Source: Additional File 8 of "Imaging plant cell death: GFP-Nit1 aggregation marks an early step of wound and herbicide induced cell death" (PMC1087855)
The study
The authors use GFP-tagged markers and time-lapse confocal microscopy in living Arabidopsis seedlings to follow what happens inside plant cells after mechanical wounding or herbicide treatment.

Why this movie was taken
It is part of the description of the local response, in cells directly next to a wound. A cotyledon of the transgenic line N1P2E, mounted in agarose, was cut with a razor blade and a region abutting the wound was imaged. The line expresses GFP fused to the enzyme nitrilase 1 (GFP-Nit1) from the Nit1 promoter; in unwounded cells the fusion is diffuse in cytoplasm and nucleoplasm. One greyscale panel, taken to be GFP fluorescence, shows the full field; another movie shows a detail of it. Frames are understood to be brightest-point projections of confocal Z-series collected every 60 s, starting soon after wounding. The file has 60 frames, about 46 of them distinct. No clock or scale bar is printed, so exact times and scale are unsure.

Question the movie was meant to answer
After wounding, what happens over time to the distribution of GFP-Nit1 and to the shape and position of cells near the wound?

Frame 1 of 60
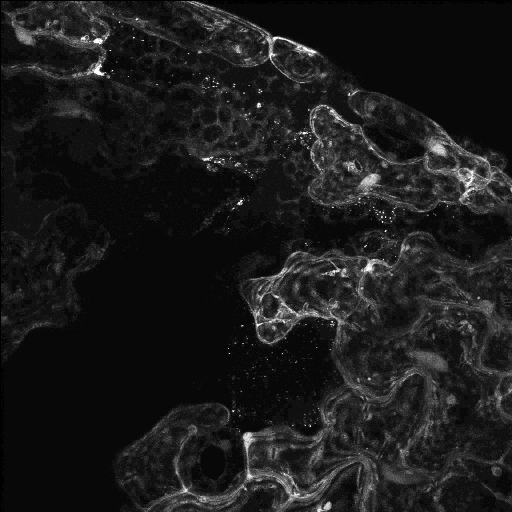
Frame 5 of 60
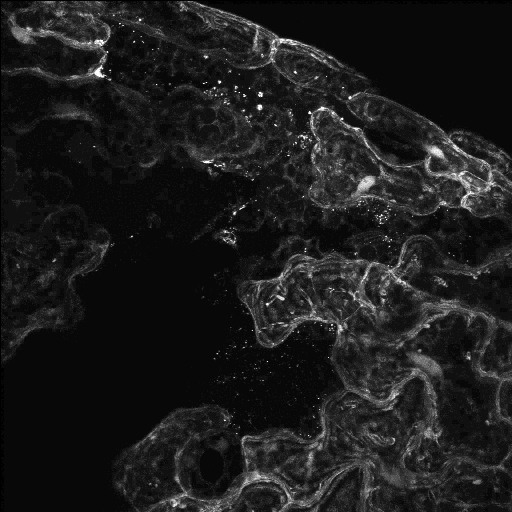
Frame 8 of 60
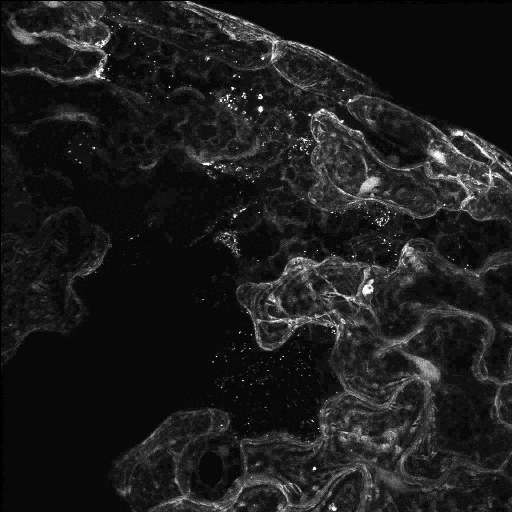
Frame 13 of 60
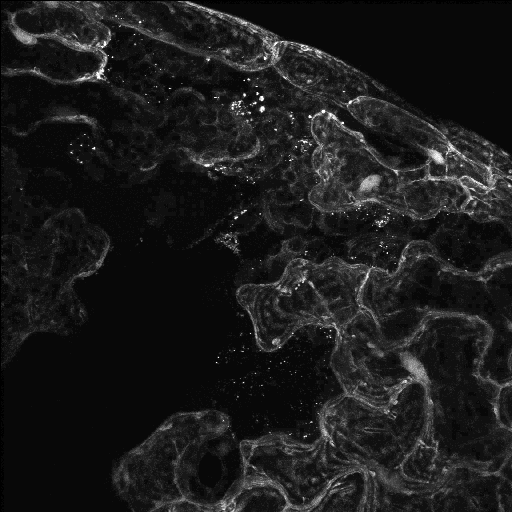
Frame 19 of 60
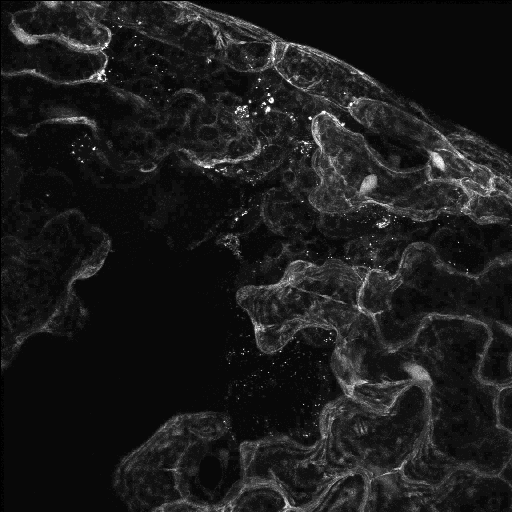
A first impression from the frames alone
Smooth nucleus-sized disc turns granular within minutes, then condenses. Seen: the dim disc has no clear granules at frames 1-3, a few by 4-5 and about ten by 8-11, many near its rim. It later becomes a tighter cluster without an obvious gain in number. Known: GFP-Nit1 aggregation is described as an early step in wound-induced cell death. Inference: clustering seems to occur in or on a dying nucleus before it compacts, and the rim preference suggests nucleation at the envelope or on bodies attached to it. The nearly constant final number suggests a limited set of nucleation sites.

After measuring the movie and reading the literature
Granules form on a dying nucleus, then crowd
In one plant cell beside a cut, bright grains of a tagged enzyme appear over a few minutes on a smooth round nucleus and crowd together as it shrinks; the source paper's Figure 2A shows what appears to be this same nucleus with grains on its rim, and its model draws grains on the nuclear envelope.

In one damaged epidermal cell beside the cut, a dim, even disc becomes studded with bright granules and then shrinks. Spot counts go from none at frames 1-3 to four at frame 5 and nine at frame 9, a rise seen at three thresholds, while the disc's own brightness hardly changes. Frames 47-60 are repeats. One control went partly against this: spots in a neighbouring collapsed-cell region also brighten at frames 6-8. Mesophyll spot counts stay flat, and the nuclear granules start earlier, at frames 4-5, so a shared focus or brightness step does not explain them, though it may add to their brightness.

How does the later cluster arise? Linking spots from frame to frame suggested that seven early granules move as one shrinking pattern throughout. A stricter test, without linking and with rotated patterns as null, keeps that only in part. All seven of seven match at frames 12, 16 and 24, against at most four by chance, with the pattern at about 0.8 of its frame-8 size. At frames 32-46 only four to six of seven match, close to or within the chance range of up to five. Late crowding may therefore include merging or uneven deformation; the disc's fitted radius falls from about 17 to 11 pixels overall. The first reader's "nearly constant number" needs correcting: four lasting granules are added after frame 25, so a limited set of nucleation sites is not supported. Shrinkage also overlaps granule growth.

Is the disc a nucleus, and are the granules on it? The movie is a projection, and nine radial positions only weakly favour a surface. The paper's Figure 2A shows single optical sections of what, from its neighbours, appears to be this nucleus: smooth at 0 min, rim granules with a plain interior at 7 min, smaller and angular at 23 and 31 min. The legend calls it nuclear contraction in a cell showing aggregation, and Figure 10 draws GFP-Nit1 dots on the nuclear envelope.

So the observation and its main reading are already in the source paper. I found no counts and no sentence about the rim in the text read. What is left as new is small: a count over time, and an arrangement kept for about sixteen frames in one nucleus. None of the other movies opened tests it; nuclear-marker lines shrink without visible granules. Attachment, membrane face, assembly site and cause are untested. Single-section imaging with envelope and DNA markers, across many wounded nuclei, would decide them.

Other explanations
Granules moved into the imaged depth, or a shared brightness step: about 6%. For: the collapsed-cell box brightens at frames 6-8, so my earlier statement of no step elsewhere was too strong. Against: nuclear granules start at frames 4-5, before that step; mesophyll counts are flat (39-49 at threshold 25); disc level is steady; single sections show the same change.
Disc is a plastid, not a nucleus: about 5%. Granules do line chloroplasts (Fig 1A), but the paper labels the Fig 2A disc a nucleus, it starts filled with GFP and is about 14 um wide by my reading of the scale bar.
Granules inside the nucleus: about 7%. The projection cannot exclude it; the plain interior in sections argues against it.
Compression hiding early granules: about 2%. The file flattens dim blocks, but Fig 2A at 0 min is also smooth.
Late crowding by granule movement, merging or uneven deformation rather than even contraction: likely contributes after frame 24, when the pattern no longer beats the null reliably.

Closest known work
PMC1087855 (source, opened): nearest known. Apparently the same nucleus, same sequence, rim granules in the figure and envelope dots in the model. Left as new: only the granule counts over time and the retained arrangement to frame 24, in one nucleus.
PMC5258727 (opened at keyword passages): cites the source for NIT1 aggregation in cell death; those passages add nothing on the nucleus.
PMC8467775 (abstract opening only): hyperosmotic stress gives proteasome foci between condensed chromatin and the inner nuclear membrane; different protein, trigger and location.
PMC8222917 (abstract opening only): review of plant nuclear shape; nothing on granules in the opening.

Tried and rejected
Looked for a second nucleus in the main movie: three other regions with granules gave none. Disc fit at frame 2 failed because neighbouring haze is as bright. Nine projected radial positions cannot settle surface against interior. Whole-movie pinning of the pattern was dropped after the null test. The claim that no neighbouring region brightens at the same time was dropped. Five literature searches gave no closer paper than the source.

